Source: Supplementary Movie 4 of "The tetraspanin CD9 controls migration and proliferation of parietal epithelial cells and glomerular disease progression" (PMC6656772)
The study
The authors ask what CD9, a cell-surface membrane protein, does in PECs, the cells lining Bowman's capsule in the kidney. They use mouse disease models, human biopsies and a cultured PEC line in which Cd9 is knocked down by lentiviral shRNA.

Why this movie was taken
It is the control-shRNA, unstimulated condition in a set of six gap assays (scramble or Cd9 shRNA; basal, HB-EGF or PDGF-BB). Scramble shRNA PECs were grown to confluence in a two-well ibidi insert and kept overnight in medium with 1% serum. Removing the insert left a cell-free gap of nominally 500 µm, seen as the smooth grey band between two cell sheets. No growth factor was added. Single panel, greyscale transmitted light, no fluorescent marker. 49 frames; the movie is stated to cover 24 h and Methods give one picture every 30 min (but mention 12 h of imaging). No printed clock or scale bar.

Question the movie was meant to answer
How do control PECs at the edges of a cell-free gap behave over time without added growth factor?

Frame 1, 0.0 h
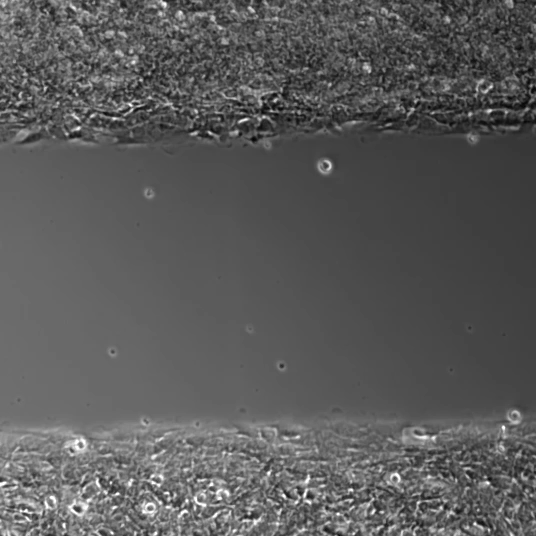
Parietal epithelial cells (PECs) line Bowman's capsule as a flat, normally quiet monolayer. In glomerular disease they can become activated, proliferate and migrate onto the capillary tuft, contributing to crescents and scars. This culture reduces that behaviour to its basics: two confluent PEC sheets suddenly given free space. In other epithelia, cells at such an edge lose contact on one side, polarise through Rac-driven actin assembly, extend lamellipodia and grip the substrate through integrins, while cadherin junctions pull followers along. Tetraspanins such as CD9 organise integrins and growth-factor receptors in the membrane. These scramble-shRNA cells should keep their CD9, so with low serum carried over from the overnight culture and no added HB-EGF or PDGF-BB, the film tests how far their own motility takes them.

At the start the sheets are at rest beside the gap. Both margins are nearly straight, and many edge cells lie stretched parallel to them, probably shaped by the insert wall. No broad lamellipodia or leader cells reach into the open substrate, so migration has not visibly begun. Behind the margins the cells are too crowded to outline individually. Scattered round, refractile bodies on the sheets could be dividing, dying or loosely attached cells; one frame cannot distinguish these.

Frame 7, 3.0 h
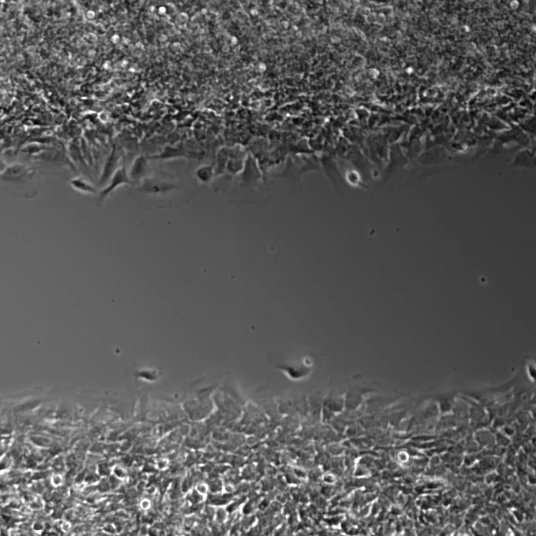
The PECs have switched from rest to migration within the first half hour or so, without added growth factor. Both sheets then advance steadily, and by 3 h the open gap has narrowed by roughly a quarter, about 20 µm/h per side if it began at 500 µm. Losing neighbours on one side probably lets Rac-driven actin push the membrane outward. Thin, faint lamellae now fringe the margins, and many upper-edge cells that lay parallel to the gap have turned to point into it, pulled into spindles or wedges. Cells behind the lower margin have become individually traceable, suggesting that crowded cells flatten and spread as space opens.

The advance is mostly a connected front, but a few cells run ahead of the lower sheet, apparently detached, as junctions give way locally. Three hours is too short for division to explain this much advance, so spreading and crawling probably dominate. Residual serum or factors the PECs secrete themselves could still contribute.

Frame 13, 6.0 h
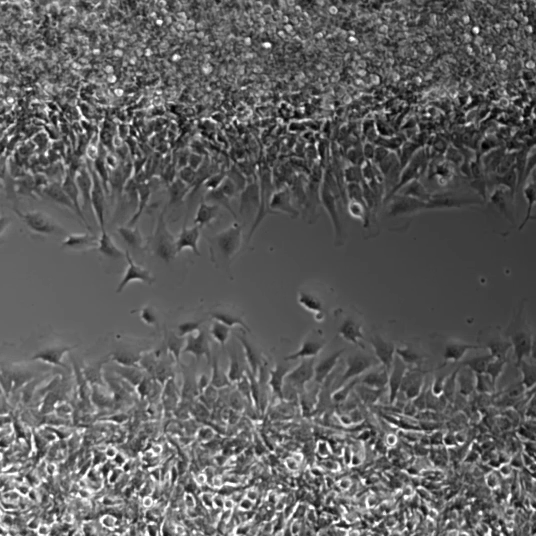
The PECs keep closing the gap without added growth factor, but the front has changed from a nearly even margin to fingers and scattered single cells. They have now covered about two thirds of the original gap, and each side has sped up from roughly 20 to over 30 µm/h, so the initial response is still building rather than fading. Cells freed from their neighbours probably polarise and crawl more easily than a packed margin.

On the upper side, one spindle-shaped leader crawls ahead, drawing out a thin tail before separating from the sheet. Just behind it, another cell stays tethered to a stream of elongated followers converging on it, probably as cadherin junctions transmit its traction. Detachment suggests that traction can exceed adhesion, so these PECs behave partly like mesenchymal cells. The two cells already free near the lower sheet also keep moving inward, at about the pace of the sheet behind them or slightly faster.

Loosening now reaches several rows back in both sheets, consistent with tension spreading or crowding easing. One round, bright cell that lay just off the upper margin at 0 h has been overtaken by the front and is still round after six hours, making ordinary mitosis unlikely.

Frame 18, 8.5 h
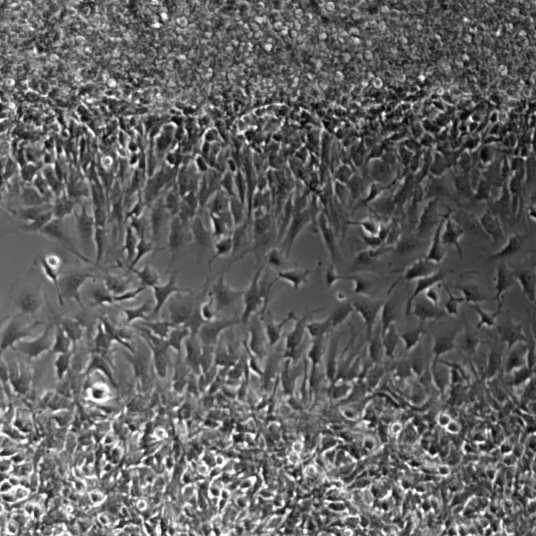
The two PEC sheets have met: without added growth factor, cells now bridge the gap almost along its whole length, leaving only pockets of bare substrate. Scattered scouts, rather than the sheet margins, make the first contacts, beginning near the most advanced leaders at about 7 h. On the opposite flank, where a broad cell lay along the upper edge, single cells break out by 8 h and fill the space.

The meeting cells do not form a tight seam. They overlap processes in an open mesh, and several turn sideways along the gap. Contact probably curbs protrusion toward neighbours and redirects crawling into remaining space, although adhesion between these cells may simply be weak.

One cell in the gap rounds up at 7 h, appears as two joined bodies at 7.5 h, and flattened cells occupy that spot later, suggesting mitosis. Division may therefore add some cells, but migration still dominates closure. A large flat cell in the lower sheet has just rounded; division or death remains possible.

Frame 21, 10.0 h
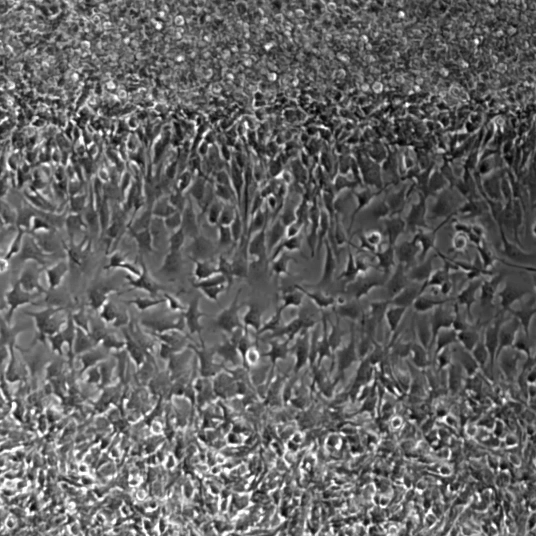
The PECs have moved from bridging the gap to filling it: the large bare areas left at 8.5 h, including the one beside the left flank, are mostly occupied, and only small pockets remain, chiefly near the middle. Closure without added growth factor is thus nearly complete at about 10 h. The cells have not stopped moving on contact. Those in the former gap keep changing shape and position between frames, many lying sideways or obliquely rather than pointing across. With no shared free edge to polarise toward, each probably steers by local contacts and leftover space. The cover is still a loose mesh, far sparser than the crowded cells behind.

The rounded cell in the lower sheet did divide: it becomes two bodies at 9.0 h, which flatten by 9.5–10 h, so mitosis now clearly contributes, though this one event says little about its overall rate. Another cell on the upper right flank has rounded, fate unresolved. The round body near the left flank stays refractile while shifting position, perhaps a loose or dying cell carried by a neighbour.

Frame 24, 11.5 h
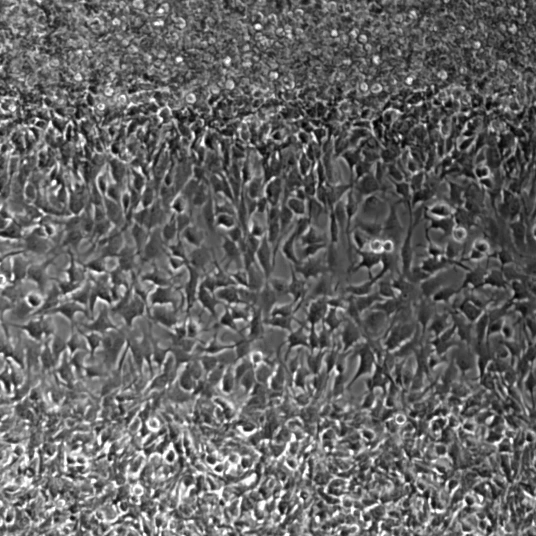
The PECs have moved from covering the gap to packing it. Most of the last pockets, including those near the middle and on the right flank, are now crossed by cells or processes, and the mesh is visibly denser than at 10 h. The few smooth patches left could be bare substrate or very flat cells. Bodies and processes still rearrange every half hour, with no lasting seam where the sheets met, so contact has not yet stopped motility. Followers along both flanks still point inward, while central cells lie at mixed angles; probably the crowded sheets keep feeding cells into the sparser centre, evening out density.

Division is also adding cells. Of two rounded cells on the upper right flank, one becomes a pair of bright, touching bodies at 11.5 h, as expected for late mitosis. The other stays round without dividing, so it may be loose or dying. Crawling still probably supplies most of the infill, since few divisions are evident.

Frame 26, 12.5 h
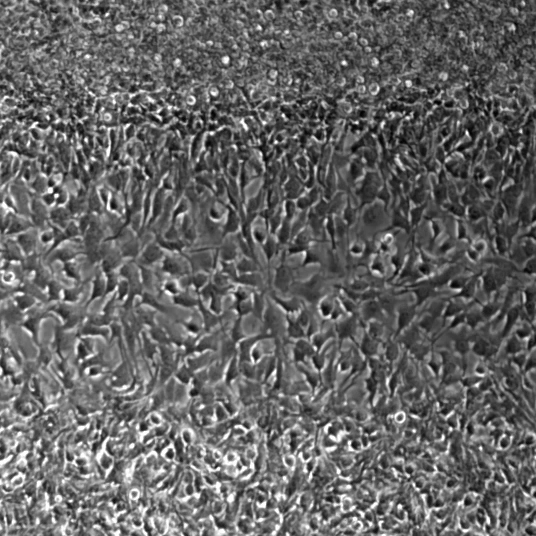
The PECs have passed from closure to rearrangement: with bridging complete and no shared edge left, they keep crawling through a cover that changes little in overall density. Contact inhibition has thus redirected motility rather than stopped it. Bodies near the left flank change shape and place every half hour, and toward the lower sheet several long, thin processes draw out side by side by 12 h, then bend into an arc by 12.5 h, probably because neighbours pull and push on them while they crawl past one another. Small smooth patches also shift, so they are probably transient openings or very flat lamellae, with cell-cell adhesion loose enough to allow exchange of neighbours.

The evidence for division on the upper right flank is now weaker. The bright pair at 11.5 h becomes a single small bright body beside flatter cells at 12 h and an uneven cluster at 12.5 h, which fits daughters respreading at different rates but also a dying cell. The round body in the lower sheet stays put, as expected for a loose or dead cell.

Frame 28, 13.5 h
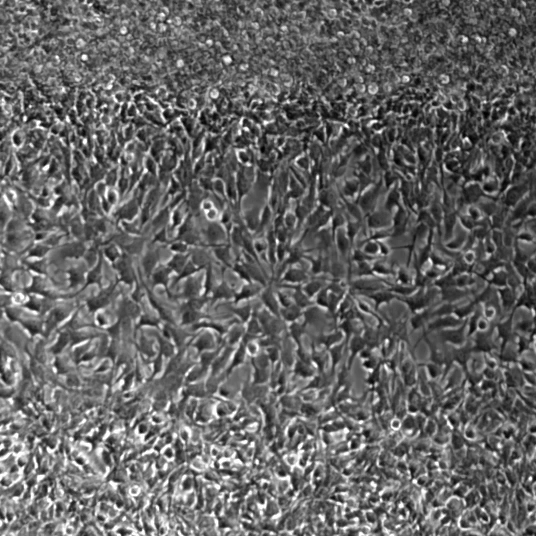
The PECs keep exchanging neighbours within the closed cover, and they now draw into local foci. In mid-gap, spindle cells and processes that already loosely converged at 12.5 h become a distinct star by 13.5 h. Its arms probably pull on shared contacts or a common patch of substrate, though overlapping crawling cells could look the same. Toward the lower left, the arc of parallel processes breaks up by 13.0 h and gives way to curved cells wrapped around one another, so that alignment was transient. Smooth patches enlarge or appear elsewhere, consistent with traction opening thin areas; overall cover barely changes.

Division continues without added growth factor. Near the right flank, one cell is round at 13.0 h and two small joined bodies at 13.5 h, as expected for mitosis. A similar pair appears on the upper side. The earlier uneven bright cluster has lost its bright bodies by 13.0 h, favouring respreading daughters over death. The round bodies in the lower sheet stay unchanged.

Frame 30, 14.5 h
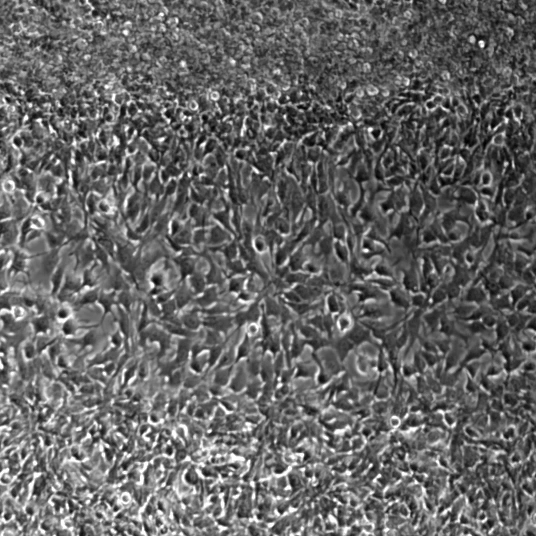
The PECs keep crawling and trading neighbours in the closed cover, with no overall change in density, but some foci outlast the cells' short-lived alignments. The mid-gap star becomes harder to see at 14.0 h, yet processes still converge on the same spot at 14.5 h. New convergences appear toward the upper left and the right flank. A stable contact or substrate patch could anchor such foci while individual arms turn over, but chance overlap remains possible.

At the lower left, the wrapped cells disperse by 14.0 h. By 14.5 h, a smooth patch crossed by fine processes lies there, beside a new parallel bundle. Nearby, one cell spreads a broad skirt around its body, suggesting protrusion without a fixed front.

Both paired bodies seen at 13.5 h have lost their rounded form by 14.5 h, supporting completed divisions. A newly rounded cell right of the star could be entering mitosis. The lower sheet's refractile bodies persist, one drifting slightly, consistent with loose or dead cells.

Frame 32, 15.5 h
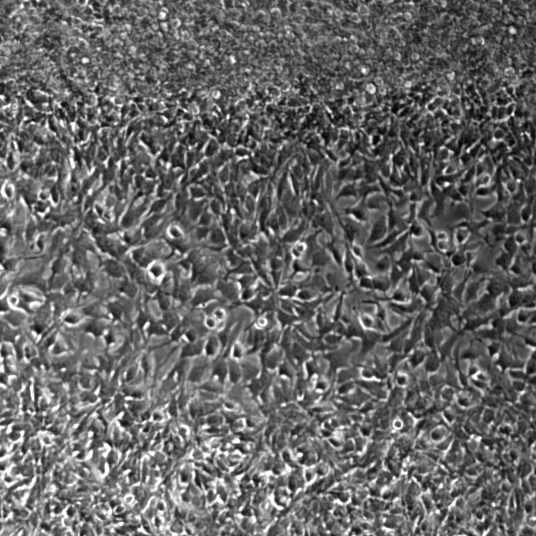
The PECs keep remodelling the closed cover without added growth factor, while division continues within it. Below and left of the star, a cell rounded by 15.0 h becomes two joined bodies by 15.5 h, the clearest mitosis since the one in the lower sheet. Small pairs above the star and on the right flank could be daughters too, but their parents are not clearly traceable. The cell that spread a broad skirt has drawn in and rounded, perhaps preparing to divide. The rounded cell right of the star shows no clear pair, so mitosis there remains unproven.

The mid-gap star is sharp again and has barely moved although its arms have changed, which strengthens the case for a lasting focus over chance overlap. Below and right of it, one smooth patch is bordered at 15.0 h by a lobed edge that is mostly gone by 15.5 h, suggesting a transient lamella. At the lower left, cells fill the former smooth patch, so thin areas keep opening and closing while overall density holds roughly steady.

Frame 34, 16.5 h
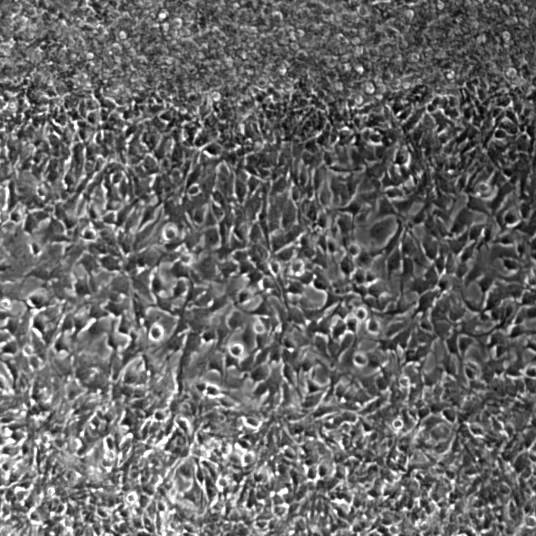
The PECs keep crawling through the closed cover at roughly steady density, but the mid-gap star now looks less permanent than I suggested at 15.5 h. By 16.5 h its radial arms have given way to an oblique strand, while spindles converge at a new focus farther up on the right and strands gather toward the left flank. These foci probably form where processes pull on shared contacts, then dissolve as cells exchange neighbours; a fixed anchor seems less likely.

The paired body below and left of the star loses its rounded form within half an hour, with flatter cells at its site, supporting completed division and rapid daughter spreading. Several cells are newly rounded mid-gap by 16.5 h, but their fates are unresolved.

Broad, lobed lamellae now spread at the lower left and right of centre. The smooth area below the new focus has a cell-like outline and a possible nucleus by 16.0 h, so at least some smooth patches are probably very flat cells rather than bare substrate.

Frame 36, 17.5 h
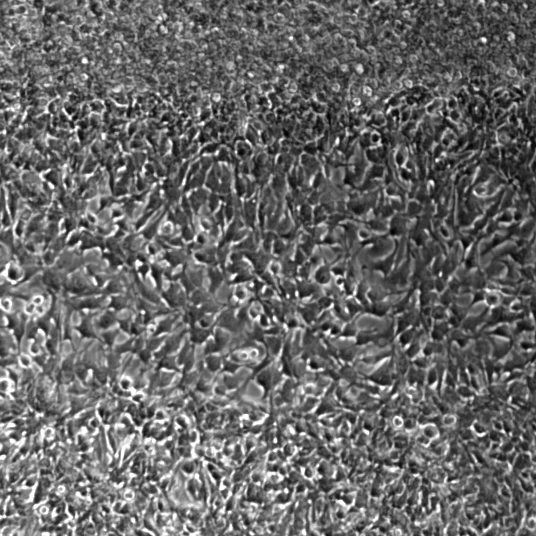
The PECs keep dividing inside the closed cover without added growth factor, and some of the rounded cells flagged at 16.5 h now declare themselves. The one left of centre becomes two joined bodies at 17.0 h and has lost them among flatter cells by 17.5 h. Its neighbour nearer the middle is already cleft into two lobes at 17.0 h, then holds two small bodies within one outline at 17.5 h, as expected for late mitosis. A rounded cell near the left flank gives way to a cluster of about three bodies; this could be daughters beside another round cell, an abnormal division or a blebbing, dying cell.

Crawling continues at little-changed overall density. The upper-right focus has dispersed, while left of centre the strands seen at 16.5 h reorganise into a star by 17.0 h. It holds its site at 17.5 h with differently angled arms, supporting foci as temporary meeting points of traction. Broad, smooth lamellae persist right of centre but change outline, so individual cells still spread and retract despite confluence.

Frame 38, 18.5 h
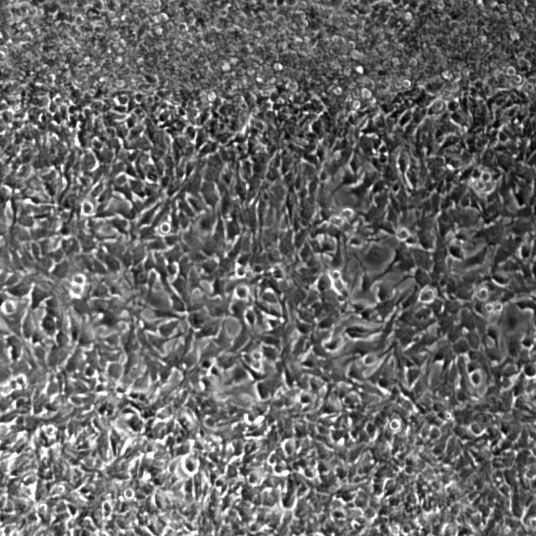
The PECs divide in a visible burst within the closed, mobile cover. Toward the lower left, three touching pairs lie close together at 18.0 h, and all three lose their rounded form by 18.5 h, as expected for daughters respreading within half an hour. Near the left flank, one cell that is round at 18.0 h becomes two joined bodies in the same place by 18.5 h, a clear mitosis. The three-body cluster farther toward the flank has vanished among flatter cells by 18.0 h, which favours respreading daughters, probably beside another round cell, over death. The mid-gap daughters stay small and paired through 18.5 h, so they respread more slowly. On the far upper right, a rounded cell already holding two bodies at 18.0 h shows three or more at 18.5 h; overlapping daughters, abnormal division or blebbing all remain possible.

The star left of centre keeps its site and is sharp again, although its arms have changed since 17.5 h. This focus has lasted at least 1.5 h, so some meeting points outlive the contacts forming them. Right of centre and at the right flank, broad smooth areas now show probable central nuclei, strengthening the case that they are very flat, spread cells.

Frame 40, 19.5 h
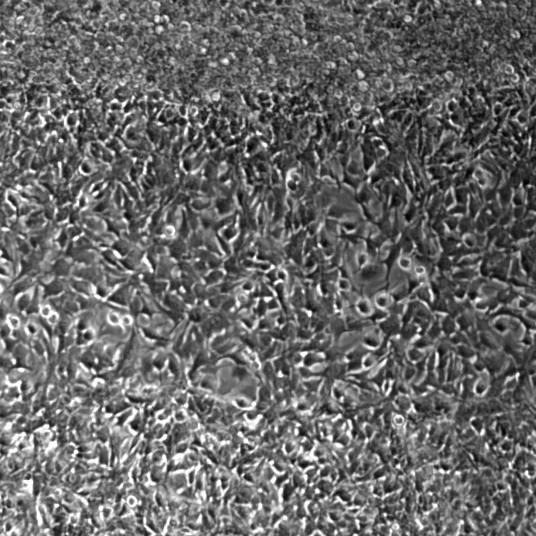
The PECs keep dividing in the closed cover, now most visibly near the left flank, while crawling continues at little-changed density. The clear pair there at 18.5 h has left its site to flatter cells by 19.0 h. A similar compact pair lies roughly 90 µm nearer the lower sheet at 19.0 h, too far for these cells' usual crawling, so it is probably another division, though a loosely attached pair could have been carried there. A nearby cell that is round at 19.0 h gives way to two touching bodies at 19.5 h, probably another mitosis; a further pair lies just inward, parent untraced. On the upper right, the three-body cluster flattens under a broad skirt by 19.0 h but keeps small bodies inside it, so spreading daughters or one multinucleate cell fit better than death. The mid-gap pair I called slow daughters is still compact after two hours, so a stalled division or dying cell now deserves equal weight.

Processes still converge near the star's site, though less sharply. Below it, curved cells frame an enlarging smooth area, probably a very flat cell or cells, or a transient opening. Right of centre, the large flat cell keeps its probable nucleus while shifting slightly.

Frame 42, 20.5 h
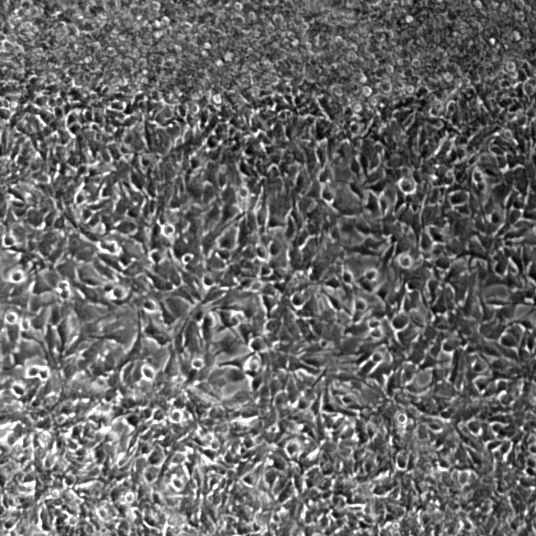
The PECs keep dividing and remodelling the closed cover, still without added growth factor. On the left flank, a cell that is round at 20.0 h becomes two joined bodies in the same place by 20.5 h, a clear new mitosis. The touching pair nearby at 19.5 h is gone by 20.0 h, replaced by a broad, smooth area, which supports completed division with daughters flattening within half an hour. Newly rounded cells, including a large one on the upper right, have no known fate. The one right of centre has stayed round throughout, so it may be arrested, loose or dying.

The star left of centre sharpens again, slightly displaced and with rearranged arms, while strands converge at a second focus toward the left flank throughout. Such foci probably persist through turnover of pulling contacts. Below the star, the enlarging smooth area reverses: processes and lobed edges subdivide it by 20.5 h, as neighbours crawl in or flat cells retract. Right of centre, the large flat cell's smooth area also shrinks, while overall density hardly changes.

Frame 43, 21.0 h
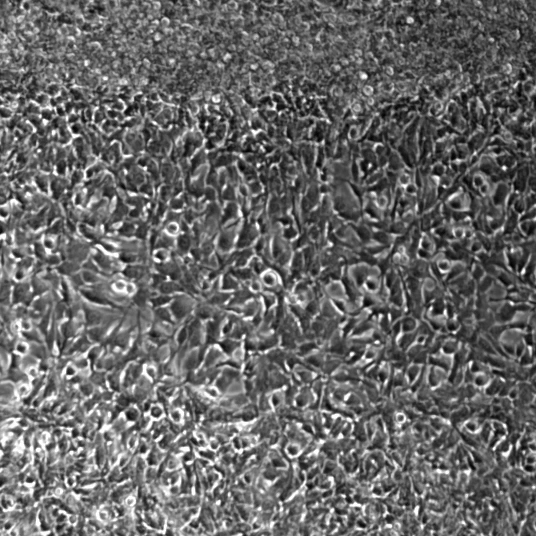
The PECs are still dividing in the closed cover without added growth factor. Near the left flank, a rounded cell between the star and the margin becomes two joined bodies by 21.0 h, as expected for mitosis, while the pair seen lower on that flank at 20.5 h loses its rounded form, consistent with daughters respreading within half an hour. The large round cell on the upper right gives way to two small adjacent bodies, so it too probably divided. The long-rounded cell right of centre now appears as a small, fainter cluster; late division and blebbing death both fit. A mid-gap cell has newly rounded, fate unknown.

Traction foci are shifting rather than disappearing. The star's arms blur while a fan of strands gathers just left of it, across a formerly smooth area, probably because flat cells there are stretched or crossed by crawling neighbours. The left-flank focus holds its site with rearranged arms. Overall density hardly changes.

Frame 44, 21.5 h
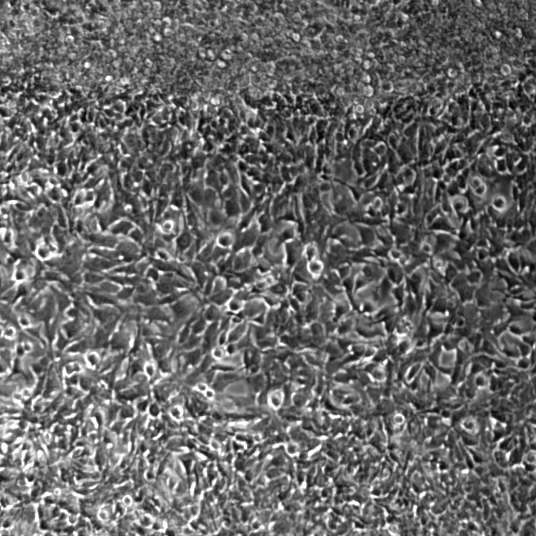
The PECs keep dividing and re-sorting in the closed cover without added growth factor, and traction now seems shared among several sites. The joined pair between the star and the left margin has lost its rounded form, consistent with daughters respreading within half an hour. At its site, spindle cells lie side by side between strands gathering to their left and another convergence toward mid-gap, probably stretched by pulling neighbours. The old star has largely broken up, whereas the left-flank focus sharpens in place.

Near the lower margin, two small touching bodies replace a bright, compact cell, probably another mitosis. The mid-gap cell that had just rounded is gone; a bright pair farther right is too distant to assign to it confidently. On the upper right, the two adjacent bodies of 21.0 h have flattened, supporting division. Farther toward that flank, a different cell keeps two bodies in one outline, as it has since 20.5 h, so a binucleate cell or stalled separation is possible. Beside it a cell has rounded within a smooth area, perhaps a flat cell retracting to divide. Right of centre, a smooth, lobed area enlarges, fitting continued spreading. Overall density hardly changes.

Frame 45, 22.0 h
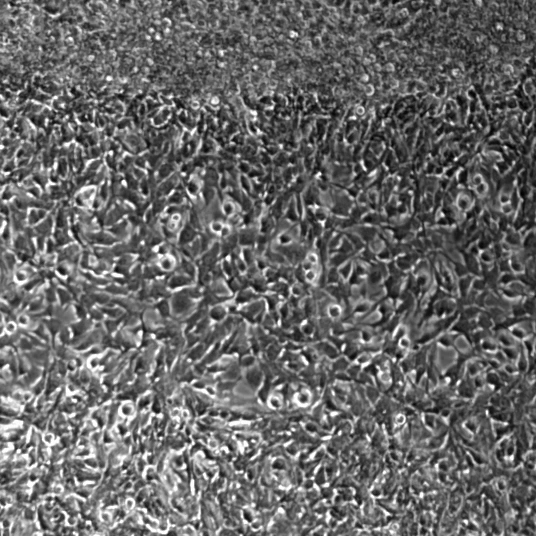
The PECs are still dividing in the closed cover without added growth factor, and the cell that had rounded within the upper-right smooth area now shows two joined bodies. This supports my guess that a flat cell retracted to divide. Left of mid-gap, one rounded cell now holds two small bodies within one outline, fitting late mitosis, and another gives way to a touching pair close by, probably also a division. The two bodies near the lower margin lose their rounded form among narrow, flatter cells, consistent with daughters respreading. The mid-gap pair stays compact, as does the older two-bodied cell beside the new upper-right pair, so not all separate quickly. Several newly rounded cells have no known fate.

The fan of strands toward the left breaks up, while short processes converge into a new star nearer the left flank, above the older focus, which is now less distinct. Pulling contacts are probably being remade as cells swap neighbours. The lobed area right of centre shrinks again as processes cross it, and overall density hardly changes.

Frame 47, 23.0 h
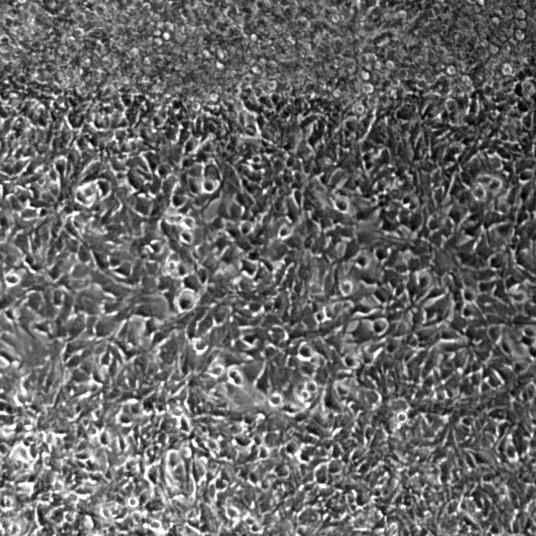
The PECs keep dividing in the closed cover without added growth factor, and several earlier candidates resolve as mitoses. Left of mid-gap, a round cell becomes a cluster of touching bodies at 22.5 h and a smaller, fainter one by 23.0 h, probably respreading daughters. The two small bodies just above it instead stay together in one outline through 23.0 h, so separation there is slow, stalled or failed. The mid-gap pair loses its rounded form by 22.5 h, and so do the new upper-right daughters. The older two-bodied cell beside them does not: a third round body lies against it from 22.5 h, perhaps a neighbour pressed close. Near the lower margin, one of two large round cells gives way to small clustered bodies, probably another division; its neighbour remains round.

Left of centre, a lobed, flat cell appears to have retracted into a large round one by 23.0 h, perhaps before mitosis. The star near the left flank is gone by 22.5 h, while spindles converge at a new focus right of centre, fitting repeated turnover of pulling contacts. A smooth area opens at the lower left as others fill; overall density hardly changes.

